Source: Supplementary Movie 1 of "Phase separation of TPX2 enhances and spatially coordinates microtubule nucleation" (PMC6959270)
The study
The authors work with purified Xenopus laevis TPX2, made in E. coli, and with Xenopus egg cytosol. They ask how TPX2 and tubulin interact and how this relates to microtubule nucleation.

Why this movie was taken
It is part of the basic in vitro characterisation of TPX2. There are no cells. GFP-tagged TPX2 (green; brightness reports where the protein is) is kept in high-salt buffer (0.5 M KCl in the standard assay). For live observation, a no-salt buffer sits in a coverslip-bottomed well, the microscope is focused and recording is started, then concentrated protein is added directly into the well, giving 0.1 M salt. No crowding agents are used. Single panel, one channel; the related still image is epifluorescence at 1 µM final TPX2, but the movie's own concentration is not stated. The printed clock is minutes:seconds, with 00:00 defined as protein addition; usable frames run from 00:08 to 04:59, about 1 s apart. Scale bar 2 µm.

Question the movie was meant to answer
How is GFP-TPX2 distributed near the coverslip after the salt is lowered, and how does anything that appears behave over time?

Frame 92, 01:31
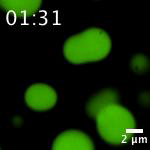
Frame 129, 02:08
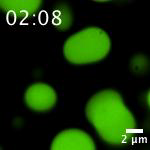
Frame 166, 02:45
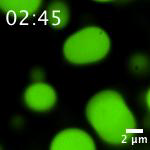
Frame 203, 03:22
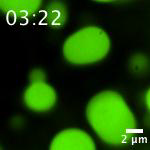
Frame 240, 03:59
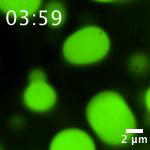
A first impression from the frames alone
Coalescence starts like a liquid but rounding stops at elongated shapes. Seen: the necks fill within tens of seconds, the outlines then change ever more slowly, and both bodies are still clearly elongated at 04:59. The notes' measurements put the older pair's excess length at about 1.4 µm rather than decaying to zero. Established: a simple free liquid droplet should relax fully to a sphere. Inference: the TPX2 dense phase may acquire a yield stress or harden within minutes, or its contact line may be pinned on glass. Early hardening would matter for how a TPX2 condensate could persist on a microtubule. Pinning is a strong alternative and this view cannot exclude it.

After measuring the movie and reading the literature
Merged TPX2 droplets stop short of round
In one movie, two of two large merged pairs of TPX2 protein droplets on a coverslip smoothed out their waist within about a minute but stayed visibly elongated to the end, and whether glass adhesion or ageing of the protein causes this is untested.

When a purified spindle protein, TPX2, is moved from high to low salt it separates into dense droplets that fall onto a coverslip and merge. A simple free liquid should end as a sphere. The first reader noticed that two merged bodies do not.

That is correct for 2 of 2 large bodies in this one field. What is not settled is why: fusing drops away from glass, on coated glass, or bleaching them at known ages cannot be done with these data.

In the pair joined at about 01:17 the waist fills with a time constant of 12-13 s at every threshold, but length still exceeds width by 1.43 µm at 04:59. The second body ends with the same excess and an aspect ratio of 1.27; before its collision the same droplet read 1.06-1.09. A smaller merged body came close to round, at about 1.10. Within the movie a plateau and an endless slow creep fit equally well, so 'stops' cannot be proved from it. The paper's Supplementary Fig. 1A extends the record: at 30:00 the bodies are still elongated, with pair A's outline almost unchanged by eye, although a coarser reading allowed about 3% shortening.

The ends of the long axis hardly move while the flanks advance. A contact line that advances over glass but does not recede would do this, and no coating is stated for this well. Ageing may add to it: bleached spots recover only to about 0.3 in ten minutes, and the last of three timed fusions is slower, 87-162 s against 12 and about 20 s. But that is one event, partly out of focus. Nor are the drops solid: its neck is largely filled by 30:00. I favour pinning plus an ageing, viscous fluid (50%) over pinning alone (28%), hardening alone (15%) or an imaging effect (7%). One imaging plane and unstable focus or brightness limit the case.

Most of this is already in the source. The authors call aged condensates hardened, show slow recovery and leave hardening open; a referee pressed the point. They picture the unrounded drops without measuring or discussing them, and Fig. 1b shows only separate round ones. A later paper repeats the ageing statement, and sticking to glass is a recognised hazard. What remains new is a set of numbers for one movie and a hint, from one fusion, of slowing within minutes.

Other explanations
1. Pinning on glass alone, constant viscosity (28%). For: ends fixed and flanks advancing in 2 of 2 large bodies. Against: the slow late neck (1 event, which may itself be stuck or out of focus) and the low FRAP recovery.
2. Hardening or yield stress alone, no role for glass (15%). For: published ageing and FRAP; a yield stress would also fill sharp necks and spare gentle ovals. Against: the ends are fixed already in the first minute, while flanks flow freely; flow continues toward 30 min.
3. Focus drift, display scaling or section geometry produces the plateau (7%). For: small droplets dim then brighten; section area depends on threshold. Against: the excess is 1.27-1.43 µm across methods, the near-round droplet reads 1.06-1.09, and the 30:00 panel is still elongated.
4. A simple Newtonian drop still relaxing freely: disfavoured (folded into the percentages above), because pair A's neck tau is 12-13 s, yet 1.4 µm of excess remains over 200 s later.

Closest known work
Nearest, opened: PMC6959270 (the source). Same: these very drops, unrounded at 30:00; hardening with age and slow FRAP stated. Left as new: only numbers for this movie (residual excess 1.43 µm, fixed ends with advancing flanks, neck times).
PMC10284871 (opened by search words): repeats that TPX2 alpha5-7 condensates rapidly lose dynamics on ageing 'as has been reported'; no fusion-shape analysis in the passages returned.
PMC8390506 (opened by search words): TPX2 and importins; nothing on fusion or ageing in the passages returned.
PMC11145189 (opened by search words): other condensates adhere to and spread on glass, and coating matters; surface interactions can alter material properties; no incomplete fusion shape seen in the passages.
PMC8514506, PMC8595643, PMC11788481 (abstract openings only): viscoelastic relaxation governs fusion; condensates as Maxwell fluids; simulated kinetic arrest of coalescence. Same class, not TPX2. Jawerth 2020, 'Protein condensates as aging Maxwell fluids', appeared only as a citation; not opened.

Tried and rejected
Dark specks as glass landmarks for pinning: between the 04:00 and 30:00 panels the specks keep their place in the frame while all drops shift together by about 0.7 µm, so they appear to belong to the camera or optics. Deciding arrest from fit quality within the movie: plateau, logarithm and double decay tie. Small droplets' brightness as proof of flattening: non-monotonic, focus or gain drift as likely. Unmasked ellipse fits of body C, contaminated by the label, replaced by masked fits. The first fusion (B) as a fourth time constant: its contact is out of focus. Satellite tau as one number (110 s): it depends on threshold, 87-162 s. Movies 3 and 4 as controls: not comparable.

